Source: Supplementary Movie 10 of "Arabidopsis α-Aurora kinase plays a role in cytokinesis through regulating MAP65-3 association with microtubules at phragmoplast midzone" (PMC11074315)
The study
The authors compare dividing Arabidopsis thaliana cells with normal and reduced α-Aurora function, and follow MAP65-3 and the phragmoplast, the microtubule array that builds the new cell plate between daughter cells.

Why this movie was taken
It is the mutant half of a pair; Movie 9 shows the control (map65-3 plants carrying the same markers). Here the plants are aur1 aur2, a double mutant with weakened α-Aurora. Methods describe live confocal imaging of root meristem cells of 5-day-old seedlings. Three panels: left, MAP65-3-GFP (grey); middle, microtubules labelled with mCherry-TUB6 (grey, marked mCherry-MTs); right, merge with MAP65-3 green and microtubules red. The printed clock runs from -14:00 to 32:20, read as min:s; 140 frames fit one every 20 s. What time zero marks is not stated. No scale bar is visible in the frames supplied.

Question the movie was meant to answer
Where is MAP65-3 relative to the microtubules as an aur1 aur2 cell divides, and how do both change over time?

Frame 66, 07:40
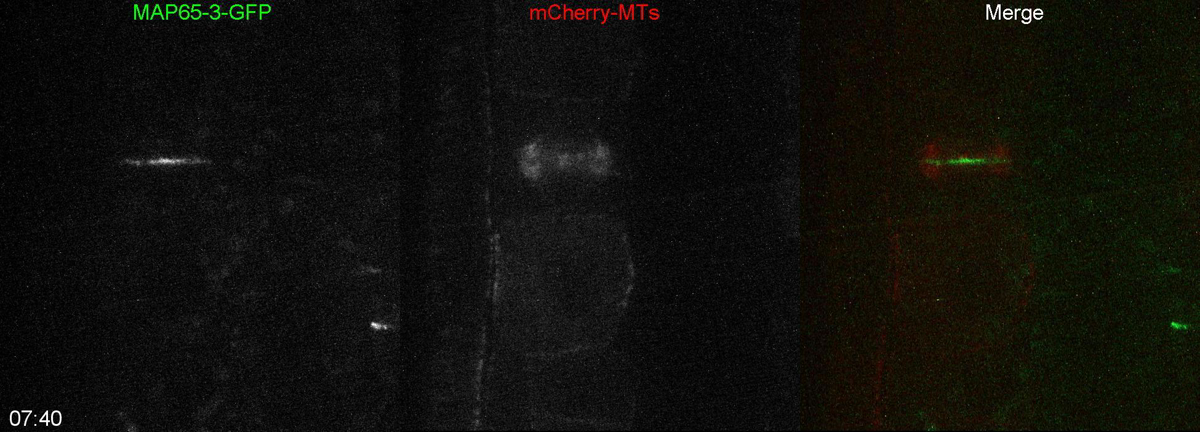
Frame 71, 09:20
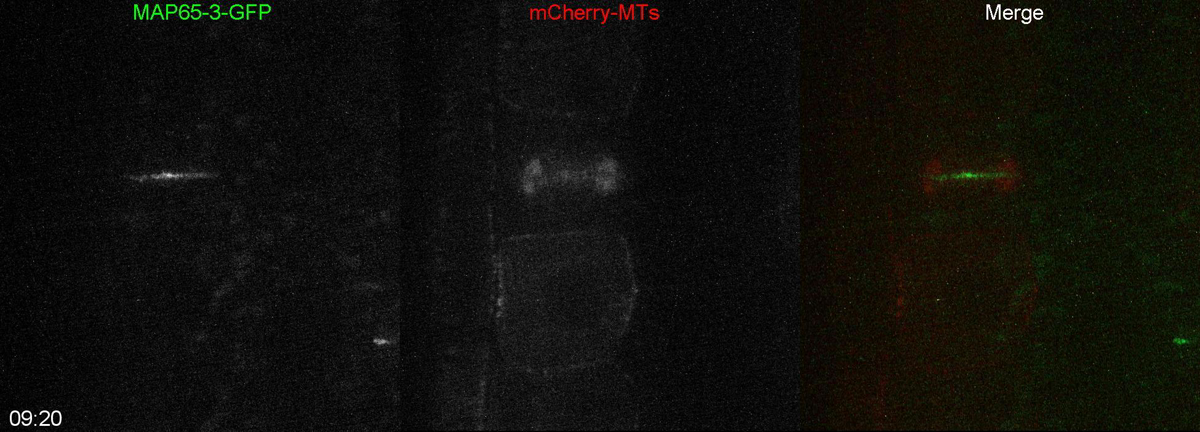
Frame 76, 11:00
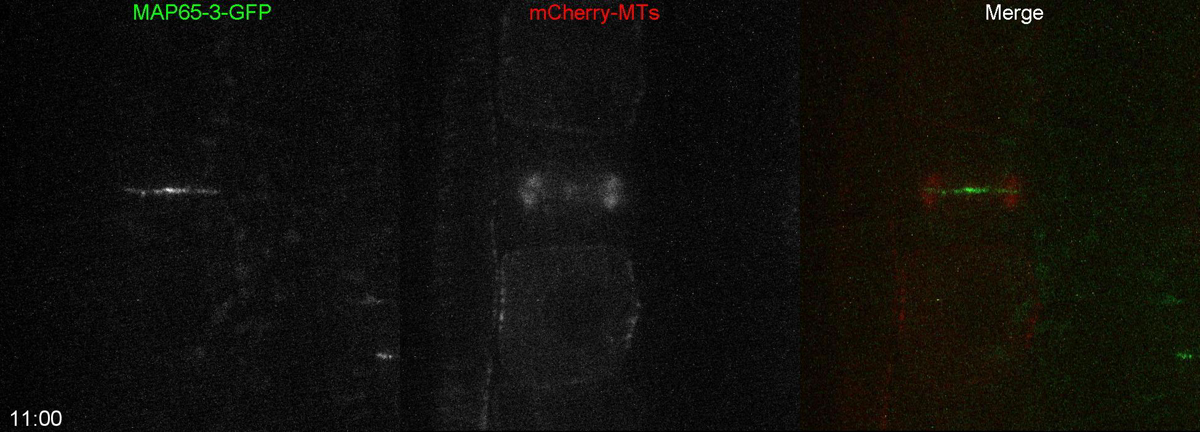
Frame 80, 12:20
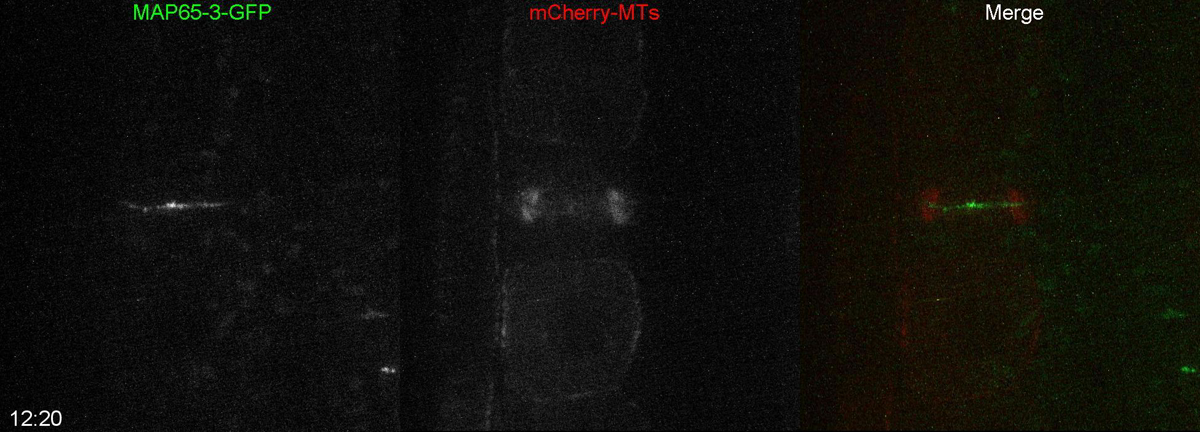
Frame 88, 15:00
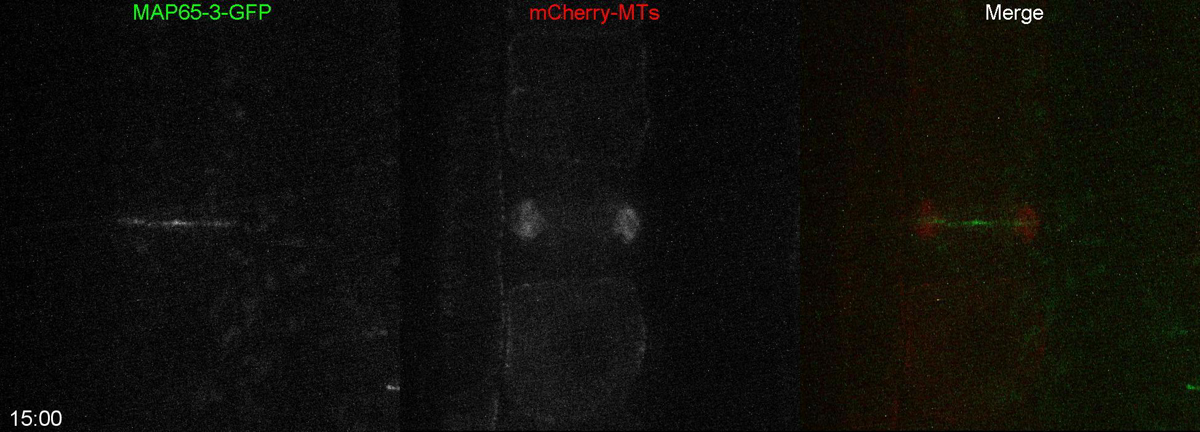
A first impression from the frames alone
MAP65-3 stays in the phragmoplast interior after its microtubules have gone. Seen: from about 07:00 mCherry-TUB6 retreats to two margins. MAP65-3-GFP still crosses the emptied interior, at first brightest in the centre (about three times marginal at 09:20, nearly twice at 15:00), later as beads that persist to 32:20. Per the notes, the control cell loses central MAP65-3 together with its microtubules. Established: phosphorylation lowers MAP65 binding to microtubules. Inference: weakened alpha-Aurora uncouples cross-linker release from microtubule loss. One cell per genotype, and native MAP65-3 is absent only in the control, so the cause is not proven.

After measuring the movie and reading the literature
Cross-linker lingers where division microtubules have already cleared
In one filmed plant cell with weakened Aurora kinase, the protein that ties microtubules together stays in the middle of the new cell wall for many minutes after most microtubules there have faded; the source paper already reports, pictures and explains this.

What could not be tested comes first: this genotype with a microtubule channel exists in one movie, one cell, and nothing here shows what physically holds MAP65-3 in place.

As a plant cell divides, the phragmoplast starts as a disk of microtubules and opens into a ring while the cell plate grows outward. MAP65-3, which ties opposed microtubules together, normally leaves the middle with them. In this aur1 aur2 cell (1 of 1) it does not. From 9:20 to 15:00 central MAP65-3-GFP is 3.9 to 2.1 times marginal, while central tubulin falls from 0.59 to 0.15 of marginal. Central tubulin halves by 7.3 min, GFP by 13.7; in the one control cell both halve together, at 9.0 (GFP) and 9.3 min. Bleaching, saturation and repeated frames do not explain it. The central excess ends near 22:00, and the beads at 32:20 are a small remainder.

The pattern appears and disappears as a phosphorylation account predicts, one cell each: phospho-dead AA in map65-3 keeps its centre (GFP 17.3 min, tubulin 6.7), and phospho-mimic DD clears. AA works without functional native MAP65-3, which largely answers the first reader's genotype caveat.

None of this is new. The paper describes retention at the dismantling centre and late outward movement. Fig. 4e prints this movie with arrowheads on the interior, Fig. 6 shows AA and DD in map65-3, Fig. 7 shows both in aur1 aur2, and Fig. S4 shows slow late exchange.

'Uncoupled from microtubules' is unproven, hence 'partly supported'. Reviewer 2 argued that MAP65-3 sits in a microtubule-free region, held by partners; the authors answered that retention coincides with residual microtubules, then allowed other partners, and printed this movie at 30:20. The pixels cut both ways. Mean midline tubulin is at the null at 17-20 min with GFP about 28 null SDs up. But a broad tubulin residue remains, and beads carry extra red signal, 2.7 +/- 0.5 units at 15-20 min; GFP elsewhere shows 5.9% in red against bead slopes of 0.8-10.7%, so bleed-through and faint microtubules are not separable. In Fig. S5 BUB3.1 and Kinesin-12A cross the mutant interior, but the TRS120 cell does not clearly do so. A non-microtubule anchor is therefore an inference, at about one in five, and already in print as a question.

The nearest other paper opened is on sac9-3, where MAP65-3 also persists at the cell plate through a lipid phosphatase. What is left as new is a time course of one cell.

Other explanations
1. Held on sparse residual antiparallel microtubules (authors' reading; about 60% as physical substrate). For: broad tubulin residue and bead-linked red signal; a remnant of central tubulin in the Fig. 7b AA cell and the Fig. S5a BUB3.1 cell. Against: mean midline tubulin at the null while GFP is about 28 null SDs up; the bead signal is near what bleed-through could give.
2. Held by cell-plate membrane or partner proteins (about 30% contributing). For: midline tubulin null; beads on FM4-64 plates; BUB3.1 and Kinesin-12A cross the interior in aur1 aur2. Against: those partners are said to depend on MAP65-3; pull-downs showed no changed interactor; the printed TRS120 mutant cell at 9:00 looks confined to the margins, unlike WT at 10:00, so a shared plate anchor is not shown by that panel.
3. Expression level or native protein in aur1 aur2 (about 10%). Against: dim GFP in Movie 10; AA in map65-3 gives the same pattern. Levels were not measured.
4. mCherry bleaching, focus or display scaling (under 5%). Against: marginal tubulin stays about 41-53 from 9 to 22 min while the centre vanishes.
5. Generally slow cytokinesis (under 5% as sole cause). Against: central tubulin clears no later than in the one control cell (7.3 v 9.3 min).

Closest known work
PMC11074315 (source, opened): same movie, same observation, same explanation. Left as new: only a quantified time course of one cell.
PMC10355833 (opened): sac9-3, MAP65-3-GFP persists at the plate inner domain and precedes branching; similar retention, different cause (PI(4,5)P2 phosphatase) and a leading-zone rather than central excess.
PMC6421500 (opened, review): phosphorylation generally lowers MAP65 microtubule binding; Aurora phosphorylates MAP65-1; the passages read show no MAP65-3 retention.
PMC8500333 and PMC10620760 (search abstracts only, not opened): animal PRC1 turnover and phosphorylation; distant parallel.

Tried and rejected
Bleaching, saturation, repeated frames and background drift: none explains it. Bleed-through test on neighbouring GFP structures: gives 5.9%, which neither confirms nor removes residual microtubules under the beads. Automatic margin-finding fails when one margin disappears (Movie 9 after about 24 min; Movie 15 at 17-20 and 24 min) and before the array splits (about 7:00); those values were not used. Lingering central microtubules in this cell: not seen, half-loss 7.3 min versus 9.3 in control. Central GFP staying high to the end: rejected, margins overtake it at about 22:00. Late GFP at the margin as marginal tubulin fades (left GFP 38 to 100, tubulin 48 to 25, 22:00-32:00) lacks a matched control, since Movie 9 ends with one margin microtubule-rich. My earlier statement that TRS120 follows the same pattern as MAP65-3 repeated the paper's text; the printed Fig. S5c panel does not clearly show it.

